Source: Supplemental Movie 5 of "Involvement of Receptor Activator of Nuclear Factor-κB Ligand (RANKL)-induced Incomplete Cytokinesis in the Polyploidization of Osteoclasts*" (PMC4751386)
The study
The authors culture bone marrow-derived macrophages from Fucci double-transgenic mice with M-CSF and RANKL, which drives them to become osteoclasts (multinucleated bone-resorbing cells), and examine how the cell cycle relates to the way cells become polyploid.

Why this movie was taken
It is a resorption assay. Cells were grown on a glass-bottom dish coated with FITC-labelled gelatin, with M-CSF (60 ng/ml) and RANKL (150 ng/ml) for 24 h, then filmed on a confocal microscope at 37 °C, one image every 30 min. Left: fluorescence. Right: the same field merged with bright field. Fucci labels nuclei: red/orange (mKO2) in G0/G1, green (mAG) in S/G2/M. The diffuse green background is the FITC gelatin; local loss of it reports degradation. Yellow and magenta arrowheads mark two cells the authors follow. No clock or scale bar is visible in the first and last frames; some frames in the file are repeats.

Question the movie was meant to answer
Do the cells degrade the gelatin, where and when, and does this vary with the cell cycle state of the cell?

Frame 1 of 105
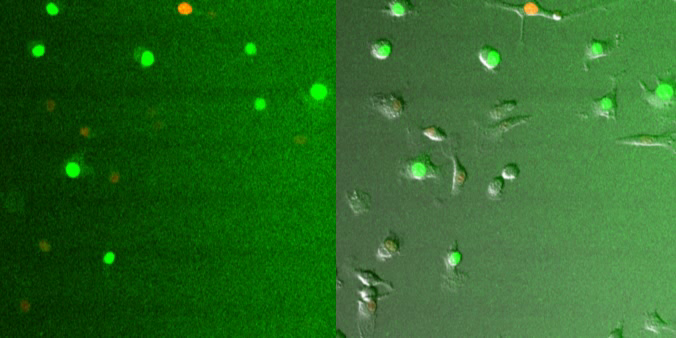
These are bone marrow macrophages being turned into osteoclasts. M-CSF keeps the precursors alive and dividing, while RANKL signals through RANK to NF-κB and NFATc1, switching on genes for fusion and matrix breakdown. In other work, such cells adhere by actin-rich podosomes and release proteases such as MMPs and cathepsin K. Here the FITC-gelatin stands in for matrix, so digestion should leave a local dark patch; acid secretion could also dim FITC, which is pH-sensitive. The Fucci probes follow cell-cycle proteolysis: mKO2-Cdt1 accumulates in G0/G1 and mAG-geminin in S/G2/M. The experiment asks whether degradation depends on that state.

After 24 h of RANKL, the cells are still sparse and seem mostly mononucleated, with no obvious large fused osteoclast. The population is asynchronous: eight nuclei carry strong mAG, so many precursors are still cycling, while one has bright mKO2 and several only weak mKO2, probably at differing points in G0/G1. Some cells are rounded and others spread or spindle-shaped, as expected of motile macrophages. Two mAG-positive nuclei look larger, perhaps from greater DNA content. The gelatin shows no clear cell-shaped loss; its broad side-to-side gradient probably reflects coating or illumination, so resorption is not yet detectable.

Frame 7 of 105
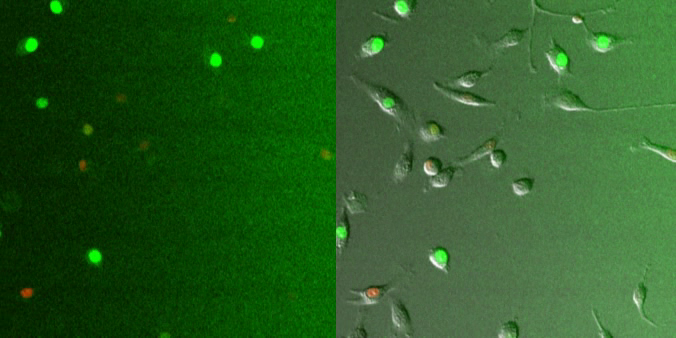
The precursors are still multiplying rather than fusing or resorbing. Three mAG-positive cells enter mitosis together: mAG-geminin, confined to the nucleus in G2, spreads through each cell body, as expected when the nuclear envelope breaks down. By the next time point the signal is gone, consistent with APC/C-driven destruction of geminin at mitotic exit. Two of these cells are replaced by pairs of unlabelled cells, probably newborn daughters that have not yet accumulated mKO2-Cdt1; the outcome of the third, at the field edge, is less clear. Two of the three were the large nuclei noted earlier, which now look like ordinary late-G2 nuclei rather than polyploid ones.

Other cells are starting a cycle: a weakly mKO2-positive nucleus gains mAG, and a second becomes strongly mAG-positive, as expected at G1/S. The cells crawl and extend processes, but the gelatin shows no cell-shaped loss, so adhesion and migration precede detectable degradation.

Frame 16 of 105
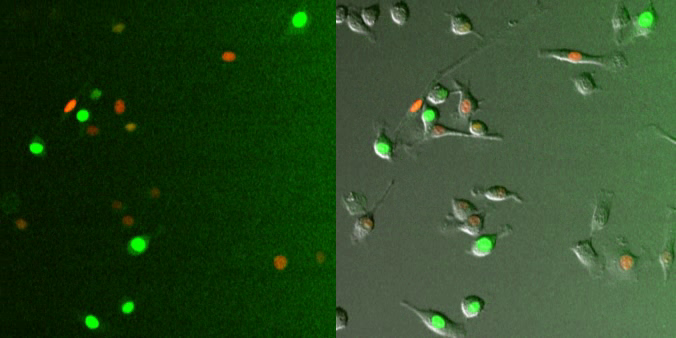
The population still splits its effort between proliferation and entry into a new cycle, with no resorption yet. A migrating cell with a strongly mAG-positive nucleus loses geminin and is replaced by two rounded, touching, unlabelled cells, which by the current frame have separated and begun to spread. Near the upper left edge, another cell fills with mAG as it rounds up, and unlabelled cells are then seen there. Both fit complete mitosis, with cytokinesis restoring single-nucleus cells rather than making polyploid ones.

Elsewhere, the mixed-signal nucleus noted earlier becomes purely mAG-positive, and a formerly mKO2-positive cell near the lower left probably follows, marking S-phase entry as Cdt1 is destroyed. Other nuclei instead build up mKO2, including a long-tailed cell that crawls in from the top; these are in longer G1 or perhaps leaving the cycle.

Several cells in different phases now crowd together, which could favour later fusion, but none fuse. The gelatin dims smoothly across the field rather than beneath cells, so bleaching or focus is likelier than digestion.

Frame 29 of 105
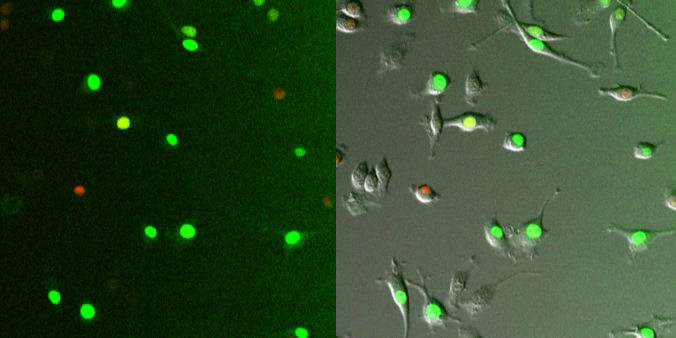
The precursors are moving from G1 into S phase as a loose wave, so RANKL has not yet stopped most of them cycling. About fifteen nuclei now carry mAG, roughly twice as many as before, and few show mKO2 alone. The elongated cell near the top passes from mKO2-only through a mixed signal to mAG over a few images, as expected when Cdt1 is destroyed at S-phase onset while geminin builds up. So high mKO2 need not mean cell-cycle exit, which I had suggested.

Division continues alongside this. At the left side, a rounded cell fills with mAG, then is replaced by two touching, unlabelled cells; two other mAG-positive cells are probably followed by similar pairs. Cytokinesis therefore still appears to yield separate daughters.

Cells now touch or overlap, including two mAG-positive ones near the top, but their bodies are not clearly fused. The gelatin shows no cell-shaped loss, so abundant S/G2 cells alone do not bring detectable degradation; matrix-digesting capacity has probably yet to develop.

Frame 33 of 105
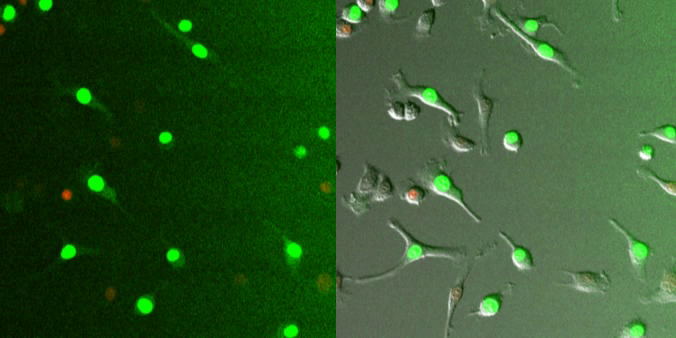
The precursors are still cycling and moving, and cell contact has not led to fusion. The two touching mAG-positive cells noted low in the field slide past each other and move apart with one nucleus each, and the overlapping pair near the top also shifts apart. Fusion competence probably still lags, since in other work RANKL must first raise DC-STAMP and related fusion proteins.

The mixed-signal nucleus loses its remaining mKO2 and becomes mAG-only as Cdt1 is destroyed in S phase. It comes to lie near another mAG-positive cell; by the next time point one of the two is gone and a touching pair of rounded, unlabelled cells sits there, so cytokinesis again gives two daughters. At the top edge another cell rounds and fills with mAG, as in mitosis, but its outcome is unclear.

Faint mAG in some cell bodies is probably cytoplasmic reporter, though ingested FITC-gelatin is possible. The gelatin brightens everywhere, so its earlier dimming was neither digestion nor bleaching but probably focus or illumination, and no cell-shaped loss appears.

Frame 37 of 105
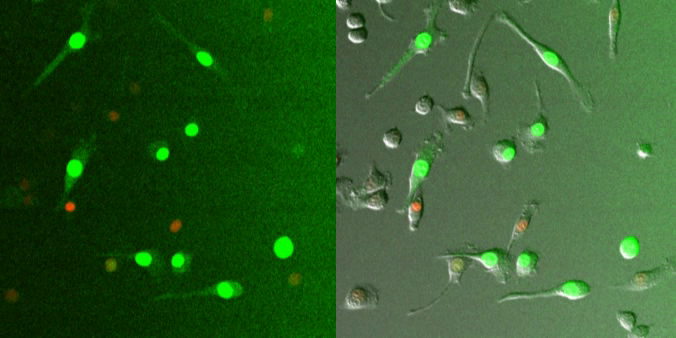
The precursors are still expanding, although one cell appears to die. Two mAG-positive cells, one near the upper left corner and one at the lower edge, are each replaced by a touching pair of unlabelled cells, as expected when APC/C destroys geminin and cytokinesis completes. A third, to the right, first spreads, then rounds up as mAG fills its body, so it is probably in mitosis. The earlier pair of unlabelled daughters separates, again leaving individual cells rather than a binucleate one.

A small rounded mAG-positive cell near the right edge becomes lobed and fragmented, then shrinks and loses most of its signal. This fits apoptotic blebbing better than division, since no daughters appear.

One nucleus now carries both probes, marking a new G1/S transition. A bright mKO2 cell touches a large mAG-positive cell, but their nuclei and bodies remain distinct. Speckled signal in a migrating cell's tail could be reporter or ingested FITC-gelatin. The cells leave no dark tracks, so degradation remains undetected.

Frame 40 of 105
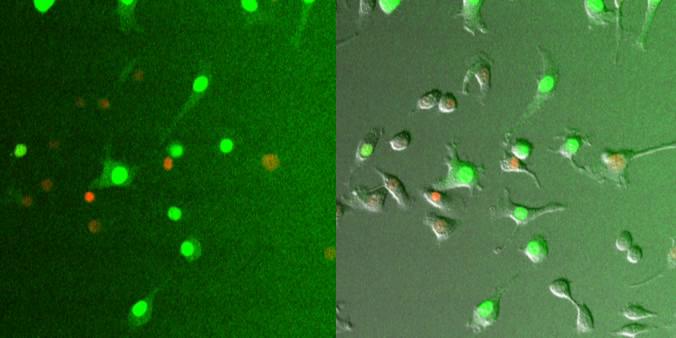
The precursors complete two more divisions while other cells enter S phase. The rounded, mAG-filled cell called probably mitotic in the last note is replaced by two touching, unlabelled cells, which supports that reading. The tailed mAG-positive cell beside it is likewise replaced by a pair; these daughters crawl apart but stay joined by a thin strand, probably a late cytokinetic bridge awaiting abscission. A join like this should not be mistaken for fusion.

The mixed-signal nucleus low in the field becomes mAG-only as Cdt1 is lost, and a cell entering at the left shifts the same way. The bright mKO2 cell and its large mAG-positive neighbour separate, then lie close again with distinct nuclei, so their contact did not commit them to fuse.

A weakly mKO2-positive cell crawls in from the right and reaches the shrunken remnant of the dying cell, which is then no longer seen as a separate body. It has probably been engulfed, as macrophages commonly do with apoptotic cells. The gelatin still shows no cell-shaped loss.

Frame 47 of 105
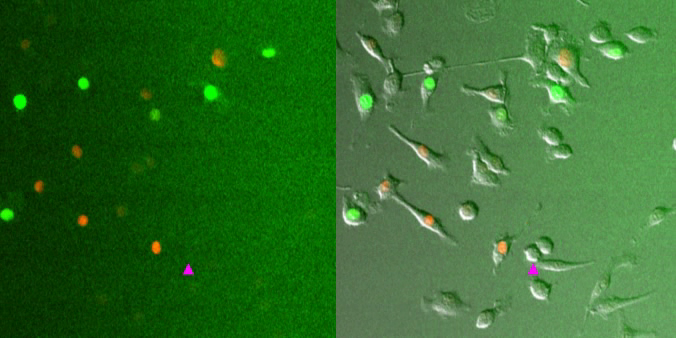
The precursors discharge the earlier S/G2 wave into division, so mAG-positive nuclei fall to about six. The large mAG-positive cell beside the bright mKO2 cell rounds and fills with mAG, then a touching unlabelled pair takes its place: it divided rather than fused with its neighbour. At least three others do likewise. The magenta-marked cell goes from a nucleus-confined signal to a round, filled cell, then to small, rounded, unlabelled cells at the arrowhead, probably its daughters in early G1, with geminin destroyed and Cdt1 not yet accumulated.

Near the top, another mAG-positive cell gives way to two unlabelled cells joined by a strand that lengthens as they separate, probably a late cytokinetic bridge. One end now reaches a crowd around a cell with a large mKO2-positive nucleus, where contact is close but fusion is not established.

Two mixed-signal nuclei become mAG-only, so S-phase entry continues. The gelatin still lacks cell-shaped loss, including beneath the marked cell, so its mitosis brought no detectable digestion.

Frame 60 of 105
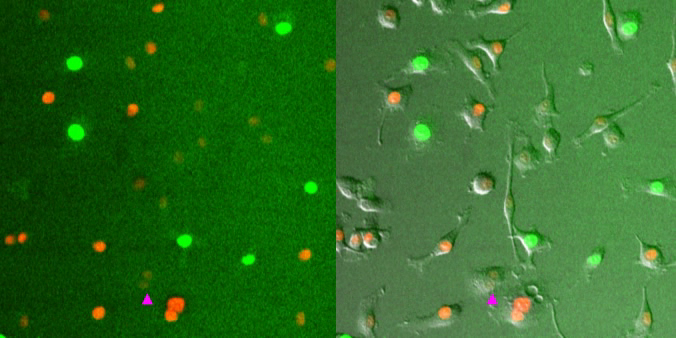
The culture is shifting toward G0/G1, and the first gelatin digestion begins beneath mononucleate cells. An mKO2-positive, single-nucleus cell near mid-field, its Cdt1 signal rising, moves off and exposes a faint spot where its nucleus had rested; a second spot appears beside a similar cell below it. Both spots, about a fifth dimmer than the surrounding gelatin, stay put as the cells move. Matrix-digesting capacity therefore does not require fusion. Cycling continues: one mAG-filled cell rounds up and gives way to small unlabelled cells.

The magenta-marked cell revises my last note. Its two small post-mitotic cells are replaced by one larger rounded cell at the next time point, 30 min later, which eventually flattens with two faint mKO2 nuclei side by side. Incomplete cytokinesis, with the daughters never fully parting, fits best; prompt re-fusion is possible.

The cell with the large mKO2 nucleus crawls down to a weakly mKO2-positive neighbour. At the next time point the two nuclei lie together, and the newcomer brightens to match within an hour, so they have probably fused. The original nucleus keeps about twice the usual area, perhaps from polyploidy or tightly packed nuclei. The gelatin is darkening beside this pair by the end.

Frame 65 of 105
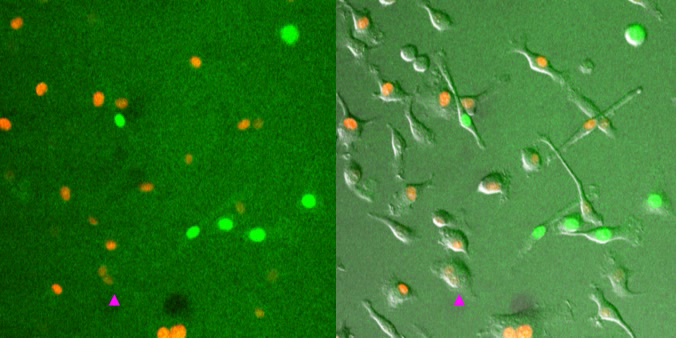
Gelatin digestion becomes strong beneath the large, apparently binucleate mKO2-positive cell. As its nuclei crawl toward the lower edge, they expose a compact patch, just where the cell had stood, with only about half the signal of the surrounding gelatin. The patch persists while the cell partly returns and leaves again, which favours lasting proteolysis over reversible acid dimming of FITC. The tight shape suggests local secretion under a stationary cell, with migration then starting a new site.

The faint spots left by mononucleate mKO2-positive cells higher up also persist, and another appears there beside single-nucleus mKO2 cells. These sites lose only about a fifth to a quarter of the signal, so single-nucleus cells digest, but less deeply than the fused one.

The magenta-marked cell moves with its two weak mKO2 nuclei together, strengthening the binucleate reading, but leaves no clear loss. Cells with mAG also leave none: two new ones enter S phase, while two on the left give way to unlabelled cells, one clearly a rounded pair. So far, digestion tracks G0/G1.

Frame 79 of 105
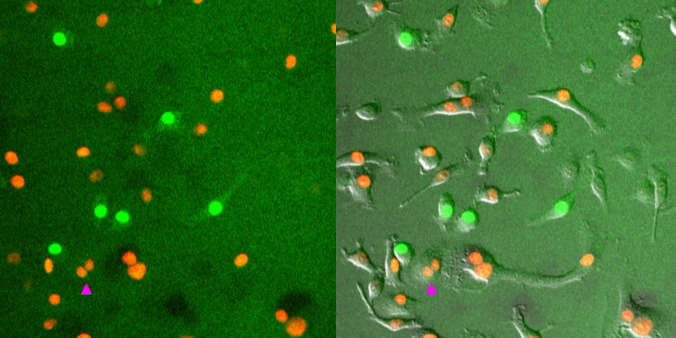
The large mKO2-positive cells have become serial resorbers, digesting at one site and then crawling to another. The first, with two nuclei, returns over its original patch, then moves up and away; the lasting gelatin loss there favours proteolysis over acid dimming. A second such cell, with one large and one smaller nucleus, enters at the lower right, and the gelatin beside it falls to less than half its former signal within one 30-min interval.

Another patch appears just as quickly beside the magenta-marked cell, then deepens as the large cell's nuclei arrive over it. The large cell's spread margin may already have reached that spot, so either could have started it. The marked cell's two nuclei stay together and brighten in mKO2, supporting a binucleate G0/G1 cell.

Higher up, two single-nucleus mKO2-positive cells come to share one long body and then travel as a pair, probably after fusing, leaving another faint patch. Gelatin loss is deepest at the large cells, so size or more nuclei may add digestive capacity.

Meanwhile several mAG-positive cells are replaced by unlabelled pairs, and two mixed-signal nuclei shift toward mAG. None leaves an obvious dark patch, so digestion still tracks G0/G1.

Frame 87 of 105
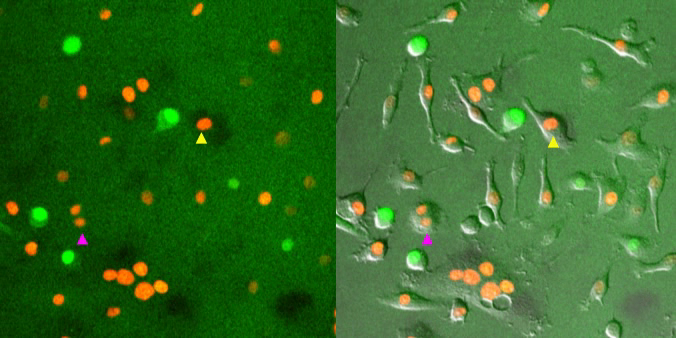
The large resorbing cell now appears to fuse with neighbours while in G0/G1. It goes from two nuclei to three as a bright mononucleate mKO2-positive cell closes in. An elongated cell with two weakly mKO2-positive nuclei then approaches from the left; 30 min later five nuclei sit clustered in one spread cell, all bright. New synthesis would hardly brighten both so fast, so they probably imported mKO2-Cdt1 from a shared cytoplasm, although flattening into focus could contribute.

The yellow-marked mKO2 cell arrives, and within about an hour the gelatin beneath it loses roughly 40% of its signal. It steps aside to expose the dark patch, shifts to make a second lobe, and returns. It appears to have one nucleus, so a mononucleate G0/G1 cell can also digest strongly. The magenta-marked cell keeps its paired nuclei but drifts off without another patch, so mKO2 with two nuclei is not sufficient.

Two mAG-positive cells give way to rounded unlabelled pairs, while two other nuclei gain weak mAG. None leaves a distinct patch, so digestion still tracks G0/G1.

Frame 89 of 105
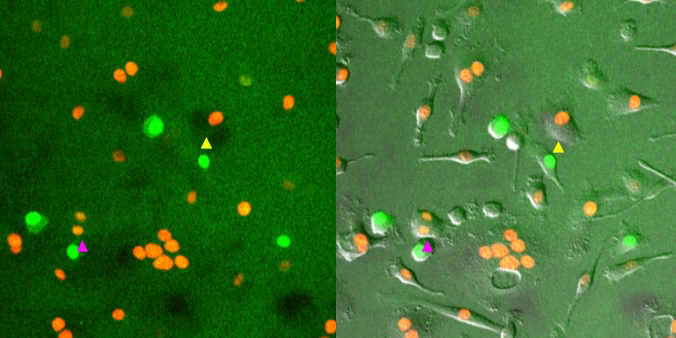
The large resorbing cell has probably recruited another fusion partner. Its five bright mKO2 nuclei become six at the latest time point, while one of two weakly mKO2-positive nuclei that were just above it is no longer seen separately. The newcomer already matches the others in brightness, which again fits reporter sharing through a common cytoplasm, though membranes are not resolved. The cell also shifts slightly away from its earlier dark patches, which persist, so fusion does not stop it moving on between resorption sites.

The yellow-marked cell steps off its patch and back within an hour, still with one nucleus. The patch stays dark while exposed and looks two-lobed, suggesting repeated local digestion by a cell that shuttles over it.

The rounded mAG-positive cell near the top gives way to a touching unlabelled pair, as in division, and another mAG-filled cell rounds up. A small mAG-positive cell crawls toward the yellow-marked one without leaving a visible track. The magenta-marked cell keeps its paired nuclei and makes no clear new patch.

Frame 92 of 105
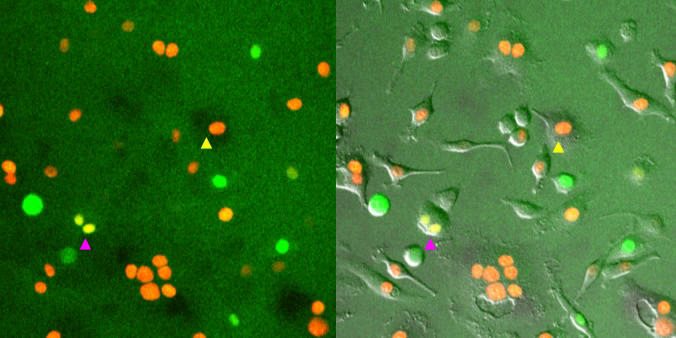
The magenta-marked binucleate cell is re-entering the cycle, and its two nuclei do so together. Both shift from mKO2-dominated to strongly mixed signal at one time point, then further toward mAG at the next, as expected when Cdt1 is destroyed and geminin accumulates at S-phase onset. Such tight synchrony supports a shared cytoplasm, in which both nuclei would see the same cyclin-CDK activity. Its earlier mKO2 state was therefore G1 rather than permanent exit, and two nuclei did not block S-phase entry. No clear digestion appears beneath it.

Its rounded mAG-positive neighbour dims and turns diffuse, probably through geminin loss in mitosis, though no daughters are yet visible. Another cell to the left fills with mAG as in mitosis, and the one near the yellow-marked cell gives way to rounded unlabelled cells.

The six-nucleus cell stays mKO2-positive and crawls downward, while the yellow-marked cell remains by its patch. Strong digestion still accompanies G0/G1.

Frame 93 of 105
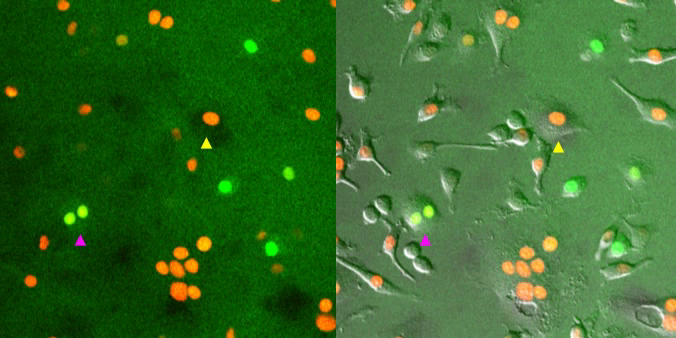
The magenta-marked cell advances into S phase with its two nuclei still in step. Both lose more mKO2-Cdt1 and gain mAG-geminin to a similar degree, which strengthens the case for one shared cytoplasm. The gelatin beneath shows no distinct new patch. Its rounded neighbour, which had turned diffuse, is now a touching unlabelled pair, confirming the mitosis suggested last time; the larger mAG-filled cell to the left gives way to another pair. So ordinary precursors still complete cytokinesis beside this binucleate cell. Another weakly mixed nucleus at the right also becomes clearly mAG-positive.

The large mKO2-positive cell shifts toward a single mKO2 nucleus nearby, and seven nuclei now cluster where there were six. The seventh differs slightly in hue, so it may be newly fused with incomplete reporter mixing, or merely touching; membranes are unresolved.

The yellow-marked cell, still mononucleate and in G0/G1, shifts slightly to expose another side of its patch, consistent with local digestion that persists as it moves.

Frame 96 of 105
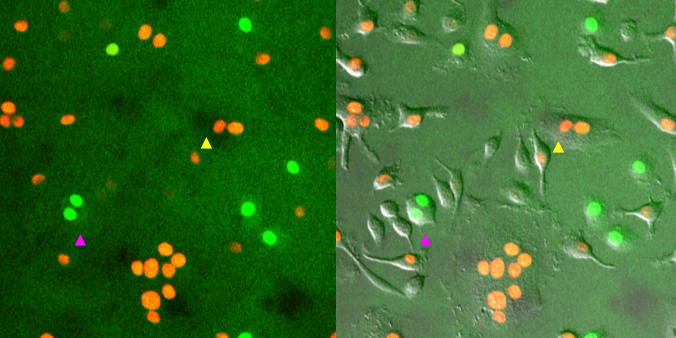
The two G0/G1 resorbing cells are probably gaining nuclei by fusion, while the magenta-marked cell goes deeper into S phase. The large cell's seventh nucleus moves into its cluster and now matches the others in hue, supporting fusion followed by reporter mixing over mere contact. A dimmer mKO2 nucleus then approaches from the lower edge and an eighth, equally bright one joins.

The yellow-marked cell is approached by a weakly mKO2-positive nucleus; at the next time point two bright nuclei lie side by side within what looks like one spread cell. The newcomer is still redder, so mixing may be incomplete and membranes remain unresolved. The dark patch predates this pairing, so the cell's digestion did not require it.

Both magenta-marked nuclei become mAG-only together, consistent with Cdt1 destruction in a shared cytoplasm, again without a clear new patch. Two mixed mononucleate cells also shift to mAG. The lower-right patch persists after its large cell moves off, favouring lasting proteolysis.

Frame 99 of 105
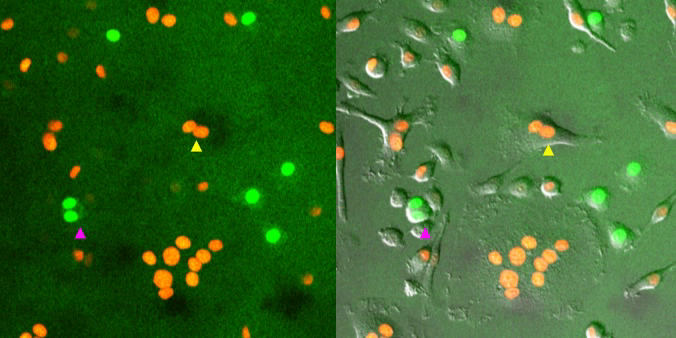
The large resorbing cell has probably taken in another mononucleate partner, and now looks like a mature osteoclast, broadly spread with a ruffled margin. The weakly mKO2-positive nucleus to its right closes in, then a ninth nucleus, about as bright as the others, lies in its place at the next time point. That abrupt gain again fits Cdt1 reporter imported from a shared cytoplasm. The dark patches beside the cluster persist.

The yellow-marked cell keeps its two nuclei pressed together in one spread body, and their hues now match more closely, which strengthens the fusion reading. As they shift aside, they expose the gelatin loss next to them.

The magenta-marked cell stays mAG-only in both nuclei, so it is in S/G2. A small mKO2-positive cell comes against it and then lies farther off, and unlabelled neighbours crowd it, yet it gains no nucleus and leaves no clear patch. Fusion as well as digestion may therefore favour G0/G1, though one cell cannot establish this. Near the top, a mixed nucleus becomes mAG-only, so S-phase entry continues.

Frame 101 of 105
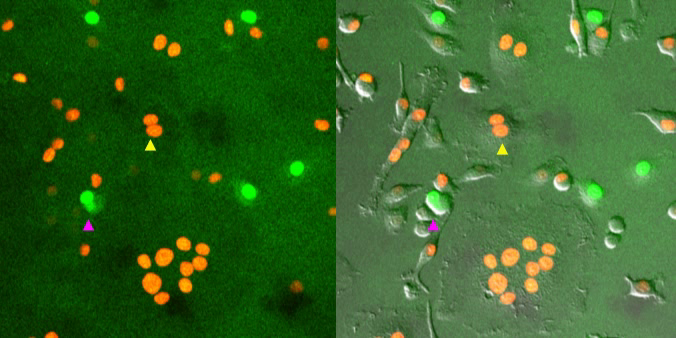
The yellow-marked cell moves on from its resorption site as a binucleate G0/G1 cell. Its two mKO2-positive nuclei travel together and now match in hue, supporting fusion with reporter mixing. The gelatin loss they leave stays dark when fully uncovered, as lasting proteolysis predicts.

The large osteoclast keeps nine nuclei and stays broadly spread beside its patches, so it gains no partner here. At the left, an mKO2-positive cell from the edge joins two others, and three nuclei now line one long body; fusion is possible, but overlap is not excluded.

The magenta-marked cell remains mAG-positive and rounded without a clear patch. One nucleus blurs into the faintly labelled cell body, perhaps from tilt or the approach to mitosis. An mAG-positive cell to the right of the osteoclast gives way to a rounded unlabelled pair, so ordinary division continues. A weakly mKO2-positive mononucleate cell settles on the older lower-right patch, which it did not create: position alone does not identify the resorber.

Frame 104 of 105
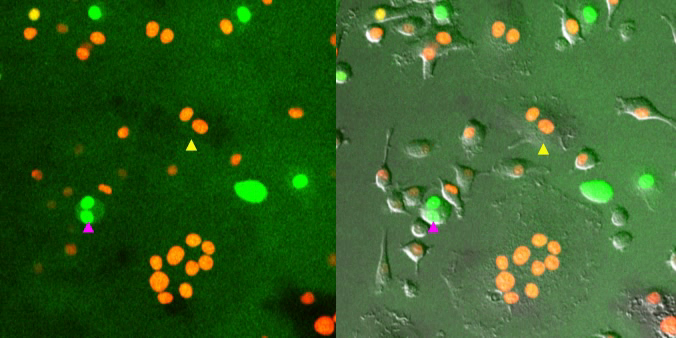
The magenta-marked cell is still in S/G2 with both nuclei intact: they are again sharply defined and equally mAG-positive within one faintly labelled, rounded body. This strengthens the shared-cytoplasm reading and makes tilt a better explanation than approaching mitosis for the earlier blur. It still leaves no clear patch. By contrast, an mAG-positive mononucleate cell beside the osteoclast abruptly fills with the reporter, as expected when its nuclear envelope breaks down in mitosis.

The G0/G1 cells keep resorbing or moving. The yellow-marked binucleate cell crawls back over the patch exposed beside it, suggesting renewed use of that site. At the lower right, a granular, ruffled cell with one very large and one smaller mKO2-positive nucleus spreads from the edge over broader, darker gelatin loss. It is probably the large cell that visited this site earlier, which carried a similar pair. The mononucleate cell there is no longer separately outlined; fusion is possible if the smaller nucleus is its own, but it may instead have been covered or pushed aside. The large osteoclast keeps nine nuclei. Across these marked and large cells, digestion still accompanies G0/G1 rather than S/G2.

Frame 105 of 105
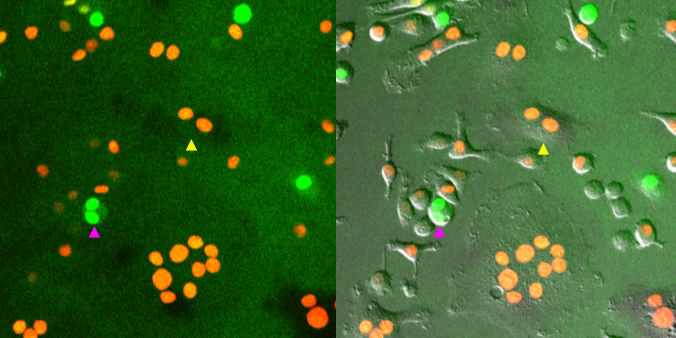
The population ends with two programmes side by side: mononucleate precursors still divide, while multinucleated G0/G1 cells hold the strongest resorption sites. The mAG-filled cell beside the osteoclast is gone, and two more rounded, unlabelled cells sit next to the earlier pair, confirming the mitosis suggested last time and fitting geminin destruction followed by cytokinesis.

The osteoclast keeps nine evenly mKO2-positive nuclei. The yellow-marked cell's two nuclei separate slightly beside gelatin that stays dark, and the lower-right cell, with one very large and one smaller nucleus, lies within the strongest loss. A cluster of at least three mKO2 nuclei enters at the lower left, probably another multinucleated cell. In the long upper-left body, the middle nucleus remains dimmer, so overlap or incomplete reporter mixing is still possible.

The magenta-marked cell stays binucleate and in S/G2, without a clear patch; whether it will divide is unseen. Digestion therefore accompanies G0/G1 here, with or without multinucleation, but this is correlation: the only patch beside the magenta-marked cell in G1 cannot be assigned to it rather than to the large osteoclast.

